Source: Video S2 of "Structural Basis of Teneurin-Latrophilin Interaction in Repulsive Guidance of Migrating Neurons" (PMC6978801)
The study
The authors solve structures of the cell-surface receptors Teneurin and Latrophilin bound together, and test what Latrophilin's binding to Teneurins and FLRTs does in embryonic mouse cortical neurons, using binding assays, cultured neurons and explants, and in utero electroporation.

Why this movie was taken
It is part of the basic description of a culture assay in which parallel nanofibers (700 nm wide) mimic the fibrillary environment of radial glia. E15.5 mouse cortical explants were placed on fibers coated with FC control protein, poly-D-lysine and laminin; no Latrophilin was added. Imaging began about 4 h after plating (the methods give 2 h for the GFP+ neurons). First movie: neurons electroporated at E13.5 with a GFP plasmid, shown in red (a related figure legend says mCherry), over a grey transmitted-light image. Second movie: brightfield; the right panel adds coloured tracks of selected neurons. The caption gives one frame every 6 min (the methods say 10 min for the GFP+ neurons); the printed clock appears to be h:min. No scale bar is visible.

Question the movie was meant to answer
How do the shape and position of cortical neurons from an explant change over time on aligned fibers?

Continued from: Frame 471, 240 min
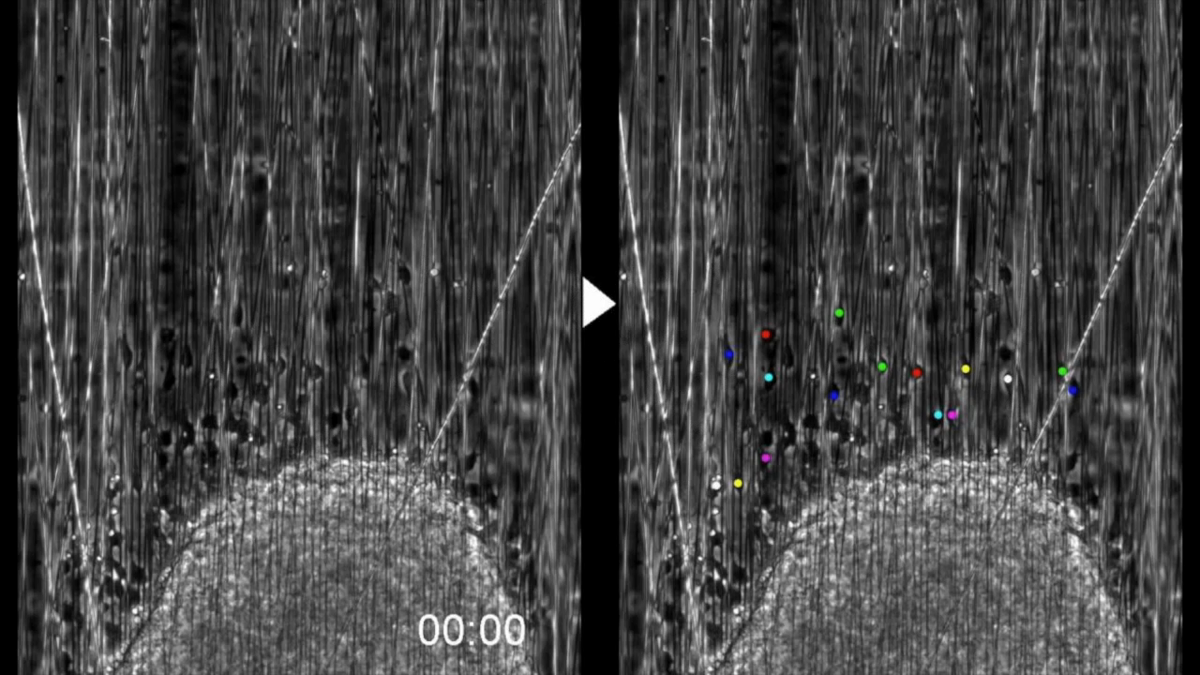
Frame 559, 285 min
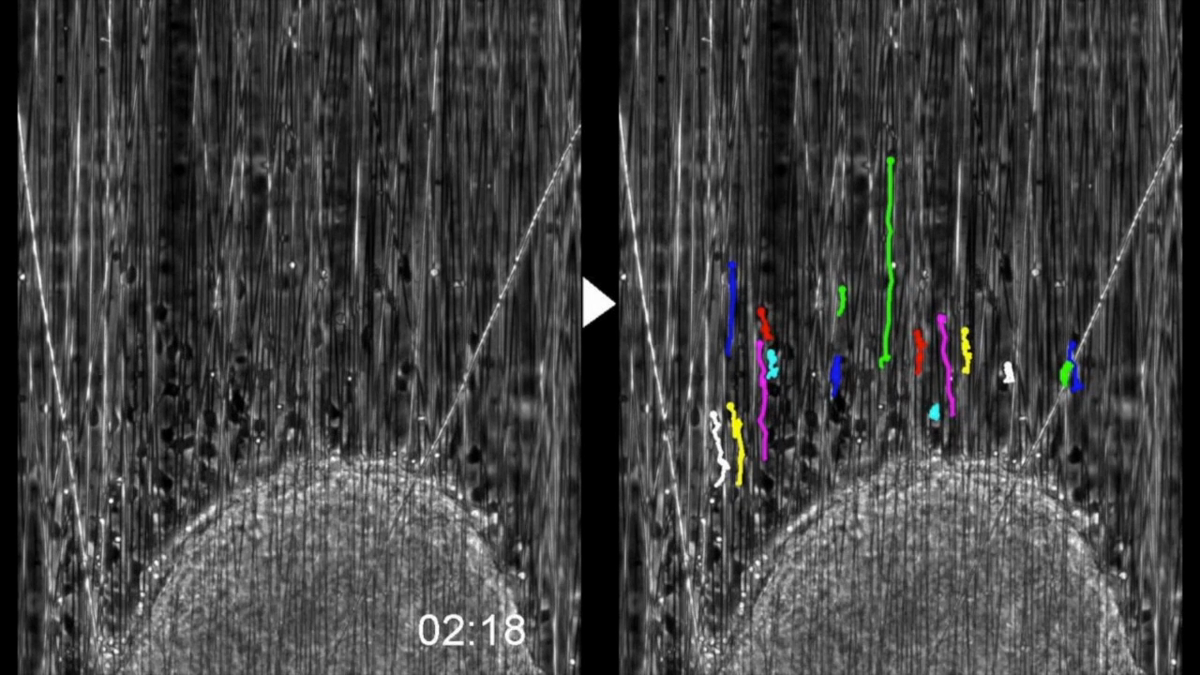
Neighbouring neurons run their own stop-and-go cycles, so saltatory migration is not peculiar to the labelled cells. One neuron near the middle of the outgrowth hardly moves until 0:36, then travels farthest, in a first run to about 1:06 and a larger one between 1:54 and 2:18, with slower progress between. Another, starting closer to the explant, advances early but then stalls from about 1:18. Two neurons at one flank of the explant stop around 1:06, one of them even backing up slightly, and resume near 2:00 while a neighbour keeps going. This lack of synchrony argues against drift or a shared stimulus, and probably reflects each cell's own cycle of leading-process adhesion and nuclear movement.

The longest tracks run along the fibers and outward, without large reversals. Several other cells barely leave their starting points, showing only small or sideways shifts, though all sit on the same coated substrate. Starting distance does not predict speed: the outermost tracked cell moves little. The fibers therefore set the axis, while polarity, local contacts or cell maturity probably determine progress. Whether outward bias persists far out is still open, since only one tracked cell has gone far.

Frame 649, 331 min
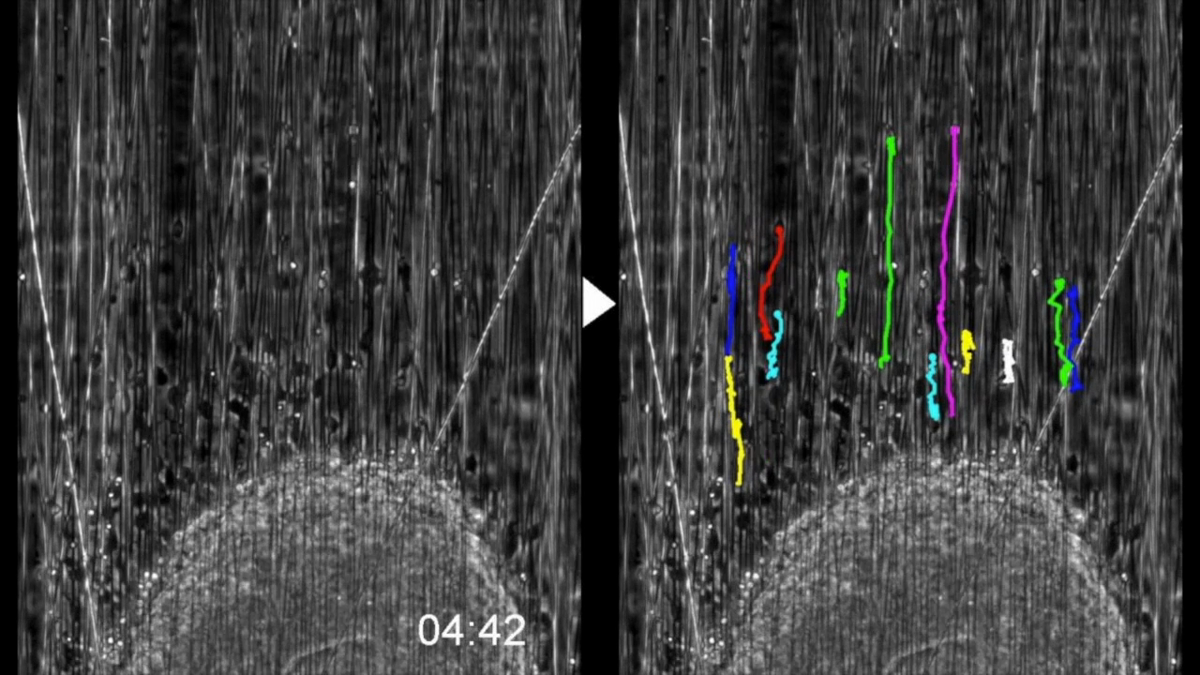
Neurons swap between paused and running states, so a cell's progress at one moment says little about its capacity to migrate. The mid-outgrowth neuron that led earlier hardly advances after about 2:30. The one that began closer to the explant and had stalled barely moves until about 3:36, then covers more than half its total path by 4:42, ending slightly farther out. Its long pause was probably not lost competence but time spent rebuilding a leading process or adhesion, though neither is resolved here. Two neurons at the explant's other flank, beside those that paused earlier, likewise advance until about 4:00, then stop. One of them had scarcely moved before 2:18, so low maturity, which I suggested for slow cells, is a weaker explanation for it.

Two tracked cells have now gone far, and neither reverses: one pauses, the other keeps going. That favours lasting polarity, but two cells cannot settle it. Another neuron moves obliquely across fibers between 3:30 and 4:18 while still progressing outward. Several tracks vanish, which shows only that tracking ended, not that those cells died.

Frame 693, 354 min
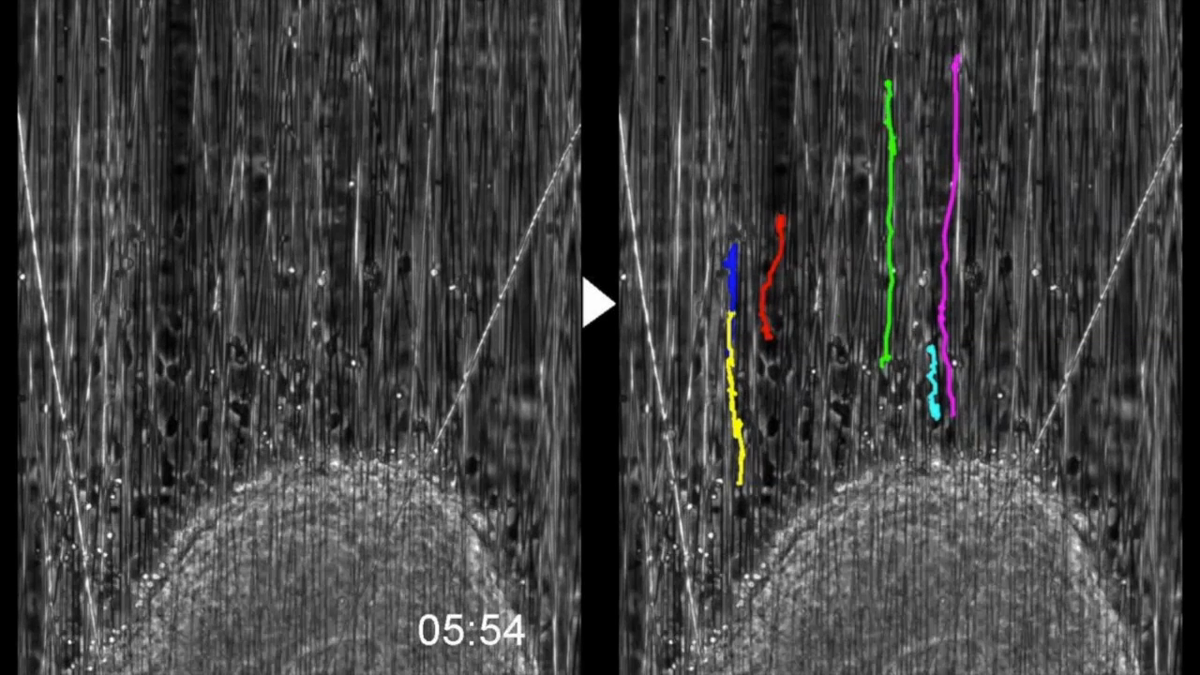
The two far-travelled neurons trade states: the one that had been running makes its last large advance by 5:18 and then stops, while the earlier leader inches forward shortly after 5:00 and moves clearly outward from about 5:24 to 5:54. It had been nearly stationary from about 2:30 to 5:00, yet resumes along the same axis and in the same direction. Its polarity therefore seems to outlast a long pause, probably because the leading process stays anchored ahead or the centrosome keeps its position, though neither is resolved here. Both cells are farther out without reversing, which adds modestly to the case for lasting polarity over a short-range explant cue.

At the flank where two neurons had paused around 1:06, one of them also speeds up, most between 5:18 and 5:36, and its track now overlaps the path of a neuron farther out. That outer cell is stalled, with only small sideways shifts, so a shared fiber route does not impose a shared pace. More tracks end here; those cells' later behaviour is unknown.

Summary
Cortical neurons leave the explant by extending a leading process along adhesive fibers and moving the soma after it in steps. In the first recording, a labelled neuron forked its process by 1:24 and followed one branch out. At the explant border it became multipolar from about 3:30, entered one branch, backed out from about 4:54 and advanced little. It settled on an outward axis after 7:24, jumped by 8:24, formed a swelling ahead of its soma at 9:48, moved into it by 10:18, slowed, and then ran fast from 10:54 to 11:36, leaving beaded remnants. Adhesion at the front and actomyosin or motors acting on the nucleus probably drive this cycle, but neither was labelled. Other labelled cells were less orderly: two moved toward the explant before turning back, and two travelled across the fibers.

In the brightfield recording, unsynchronized neurons alternated runs and pauses. One led early, nearly stopped from about 2:30 to 5:00 and resumed clearly by 5:36; another stalled from about 1:18, then ran from about 3:36 to 5:18. Both kept moving outward, while other neurons hardly advanced on the same coating.

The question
The movie answers this partly. Shape changes cyclically: the bright neuron alternates between bipolar and branched forms, and its soma stretches into the chosen process (0:48–2:54, 3:30–5:54, 9:18–11:36, first recording). Position changes in steps, mostly outward and along the fibers in the cells that travel far, with pauses (8:24–8:54, first recording; tracks through 5:54, second). The exceptions are real: inward movement and turning back (2:24–4:06), backing out of a branch (4:54–5:12) and travel across fibers (6:36–8:54), all in the first recording. Detailed shape rests largely on one labelled neuron, and brightfield tracks give position alone. Tracked cells were selected, most tracks ended early, and no scale bar is visible, so typical speeds and fractions cannot be stated. This control condition says nothing about Latrophilin's effect.

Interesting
1. The labelled neuron moved its soma into a branch, then backed out (3:30–5:54). Branch choice may remain reversible until adhesion or the centrosome commits. The reversal is clear in one cell; the mechanism is a guess. Label centrosome, nucleus and F-actin, and ask which predicts reversal.

2. A far-travelled neuron almost stopped for about two and a half hours (2:30–5:00), then resumed in the same direction, whereas two labelled neurons in the first recording approached the explant and turned back within about an hour and a half (2:24–4:06). Polarity may outlast pauses in some cells and flip quickly in others, depending on an anchored process or centrosome position. Confidence is moderate for the behaviour and low for the cause. Sever the leading process by laser during pauses, or place a second explant ahead to test for an outside cue.

3. Two neurons starting side by side near the explant differed about fivefold in net advance by 5:54. Cell-intrinsic state or contacts may matter more than the shared coating. The difference is clear, but selected cells and fiber-to-fiber variation limit its meaning. Combine birthdating and subtype reporters with tracking of all cells.

